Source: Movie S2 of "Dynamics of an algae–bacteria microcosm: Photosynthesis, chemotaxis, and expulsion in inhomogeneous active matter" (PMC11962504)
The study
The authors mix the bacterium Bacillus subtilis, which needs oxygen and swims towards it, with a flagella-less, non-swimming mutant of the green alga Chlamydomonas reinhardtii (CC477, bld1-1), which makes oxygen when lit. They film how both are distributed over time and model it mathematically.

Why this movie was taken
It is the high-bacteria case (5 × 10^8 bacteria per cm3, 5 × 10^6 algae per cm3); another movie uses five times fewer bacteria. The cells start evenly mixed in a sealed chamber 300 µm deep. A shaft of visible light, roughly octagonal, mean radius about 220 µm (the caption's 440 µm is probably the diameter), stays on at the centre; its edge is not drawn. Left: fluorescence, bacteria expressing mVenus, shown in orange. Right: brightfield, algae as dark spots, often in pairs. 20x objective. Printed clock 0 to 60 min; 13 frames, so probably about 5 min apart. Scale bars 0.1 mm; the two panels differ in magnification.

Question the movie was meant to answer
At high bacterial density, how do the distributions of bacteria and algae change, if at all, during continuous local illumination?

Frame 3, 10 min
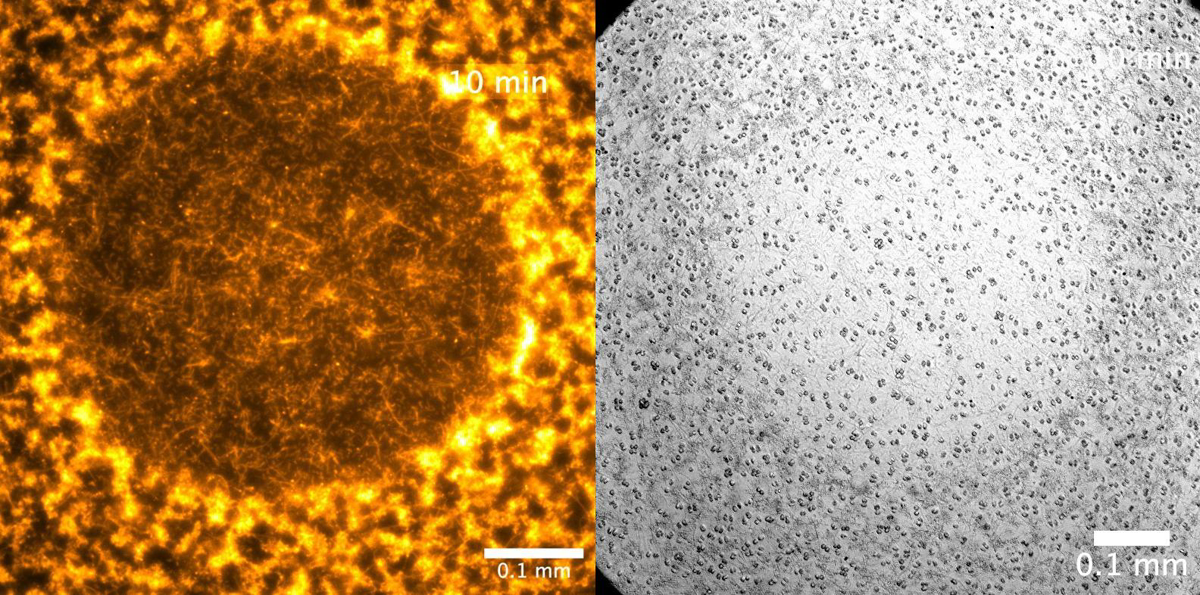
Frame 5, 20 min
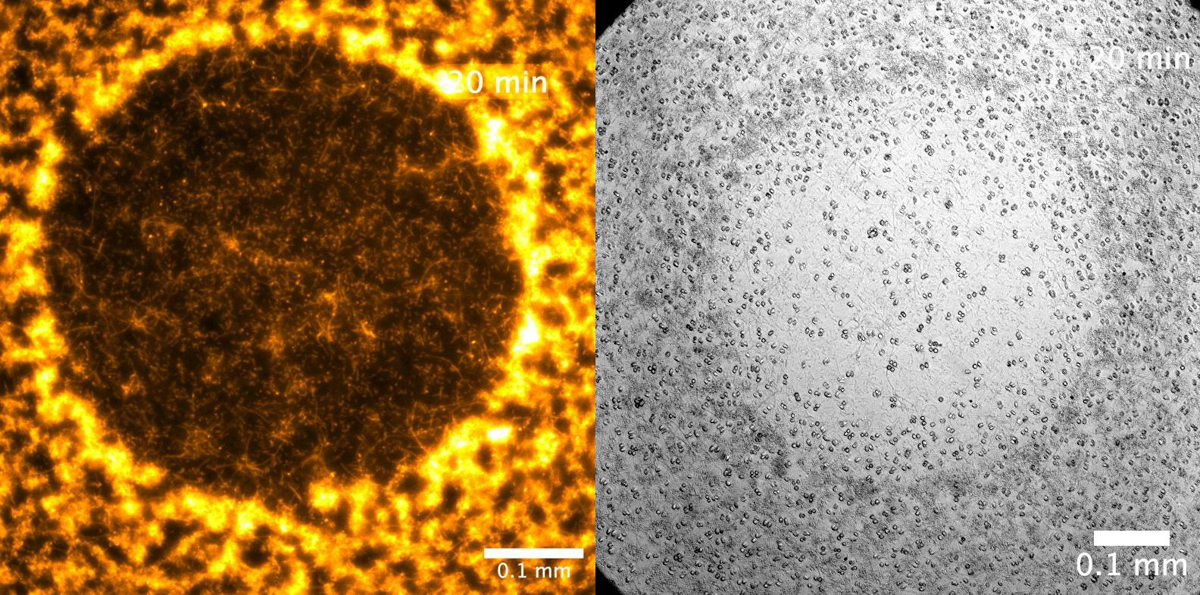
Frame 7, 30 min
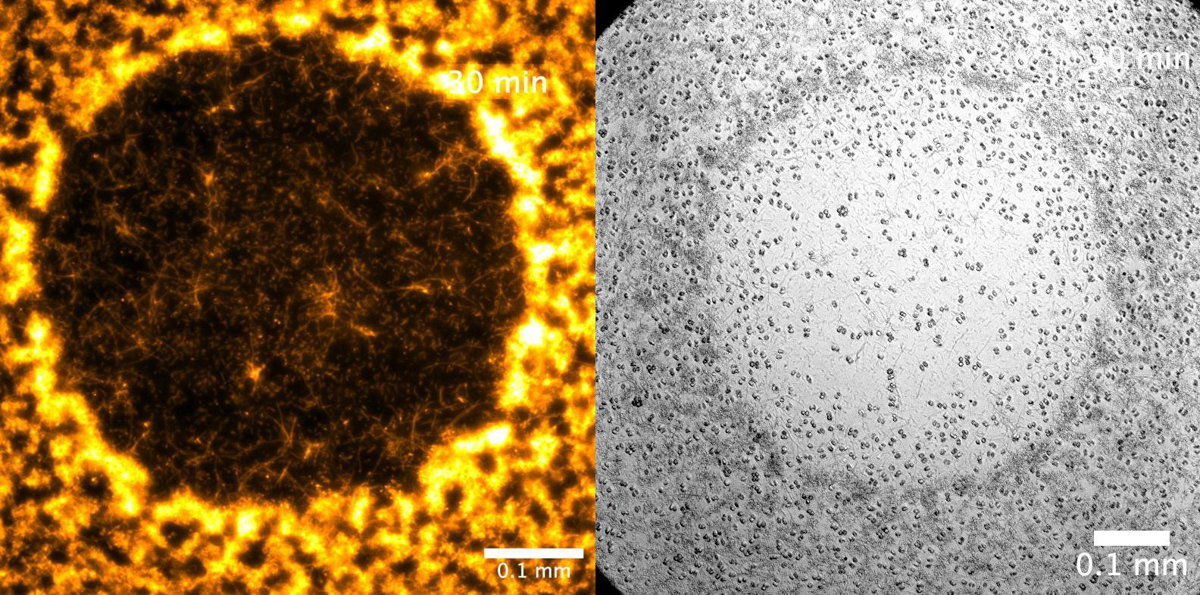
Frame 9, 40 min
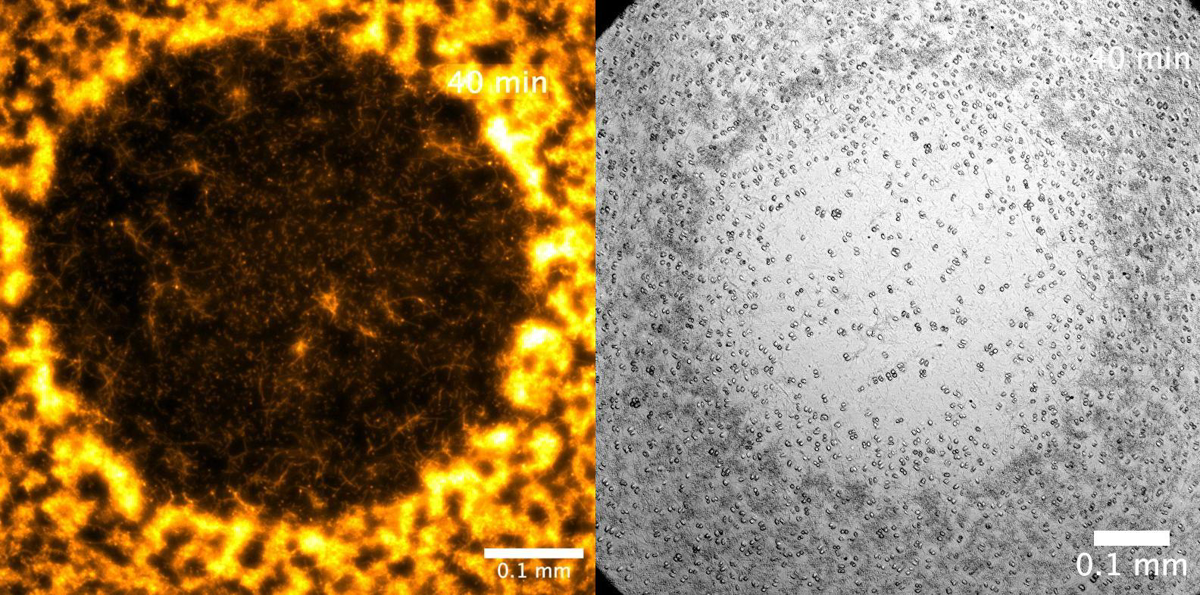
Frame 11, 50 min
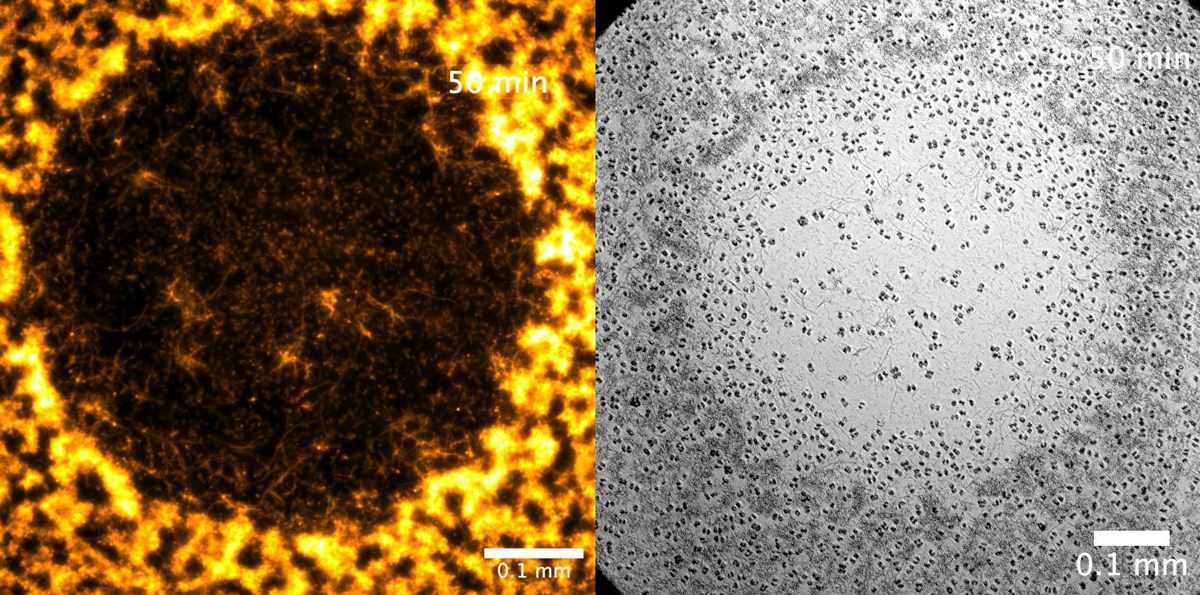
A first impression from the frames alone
Algae that cannot swim are cleared from the lit centre and crowd in an annulus inside the bacterial rim. Seen: the centre is sparser by 20 min and clearly so at 60 min, when algae form a dense ring. Algae in the bld1-1 background cannot swim. Inference: active bacteria make algae random-walk faster in the lit zone, and they linger where stirring weakens. The bacterial disc (0.54 mm) is by then wider than the stated light shaft (about 0.44 mm), so the ring may lie partly outside the light. The oxygen producers would then be leaving their own energy source, a negative feedback on the oasis.

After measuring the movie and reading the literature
Non-swimming algae leave the lit centre, forming ring
In this movie, algae that cannot swim thin out by half in the middle of a lit spot and pile up just inside a ring of bacteria, which is the headline result the source paper already reports.

The first reader saw correctly. In this one movie, algae that cannot swim leave the lit centre and crowd just inside the bacterial margin. In 8 of 8 angular sectors the centre loses algae and the annulus gains them. Within 180 µm of the centre they fall from 211 to 101 over the hour; between 180 and 270 µm they rise from 250 to 377, while the total inside 270 µm barely changes (461 to 478). So this is net redistribution. The change has begun by 10 min and survives a stricter threshold and shifted centres.

Some measurements temper the picture. Counts beyond 300 µm also rise, probably because clumped bacteria are counted, so the ring exceeds its surroundings by only about 25%. The sharpness of the last frame is partly focus. The bacterial disc, 508 to 551 µm across, is wider than the 440 µm light shaft, so the ring straddles the light edge, as the reader suspected; but only 25% of algae inside 220 µm leave the light (310 to 232).

Central clearing repeats in 2 of 2 other movies, both low-density. The narrow ring is in neither, and neither has a bacterial rim; stills of two high-density repeats show it (Fig. S3). Algae lit without bacteria stay put for 40 min (Fig. S1), and the authors recorded no warming.

The cause is inferred, not seen. I could not track cells at 5 min spacing, and oxygen and bacterial motility were not measured. Transport by active bacteria is likely. The authors measured diffusivity falling with radius and outward-biased steps, but only at low density. Faster random motion alone is too slow by their estimate, 1,600 against 30 min, so they add a drift. The reader's version is close in kind but undemonstrated. Algae carried by departing bacteria remain possible, because they gather where the total bacterial signal rises outward. The oxygen feedback is untested.

None of the observation is new. The paper's abstract names the effect; the Fig. 2D caption says the algae accumulate inside the bacterial accumulation; Fig. 3D plots it; the text says algae are confined by the ring of nonmotile bacteria. My one small difference is a peak at about 200-270 µm against about 300 µm in Fig. 3D. The nearest other paper that I opened moves passive beads the opposite way, towards faster bacteria (PMC10344923). Verdict: real, and the paper's own headline finding.

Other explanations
Collective flow, or algae carried by bacteria leaving the zone: fluorescence in the centre falls from 336 to 52 over the same hour (displayed intensity, uncalibrated). Not excluded; about 30% as a main contributor.
Heating or convection: the authors' thermistor saw no change and light alone moves nothing; about 3%.
Focus or detection artefact: two thresholds, shifted centres, 8 of 8 sectors and near-constant total argue against it, though focus exaggerates frame 13 and clutter inflates counts outside; about 2% for the main effect.
Death, or lifting out of focus: near-constant total inside 270 µm; about 3%, not zero because ring clutter could mask a small loss.
Swimming or phototaxis: mutant without flagella, stationary when alone; about 1%.

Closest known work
PMC11962504 (opened, source paper): same observation, same movie, plotted, repeated and modelled. Nothing is left as new in the observation; only an explicit oxygen-feedback wording is added, untested.
PMC10344923 (opened, passages): light-patterned bacterial motility moves passive 10 µm beads, but at a steep step and towards the faster side; no significant drift in smooth gradients. Opposite direction, no algae or oxygen.
PMC9378696 (opened, passages): passive colloids separate from swimming microalgae under confinement; there algae are the active partner.
PMC8633776 (search abstract only): motile Chlamydomonas gather in self-made oxygen gradients.

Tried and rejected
Two scripts returned no output and were replaced. For Movie S1 I first picked the centre from its own depletion; that point lay far from the panel middle, so those numbers are withdrawn and replaced by five trial centres. Tracking was not attempted at 5 min spacing. I could not confirm that expulsion is larger at high bacterial density: within 220 µm the fall is 25% here against 34-50% in Movie S1, though it starts earlier here (within 180 µm, 18% down at 10 min; Movie S1 within 150 µm, 4-8% down at 10 min). Bins and centres differ, so I make no claim.

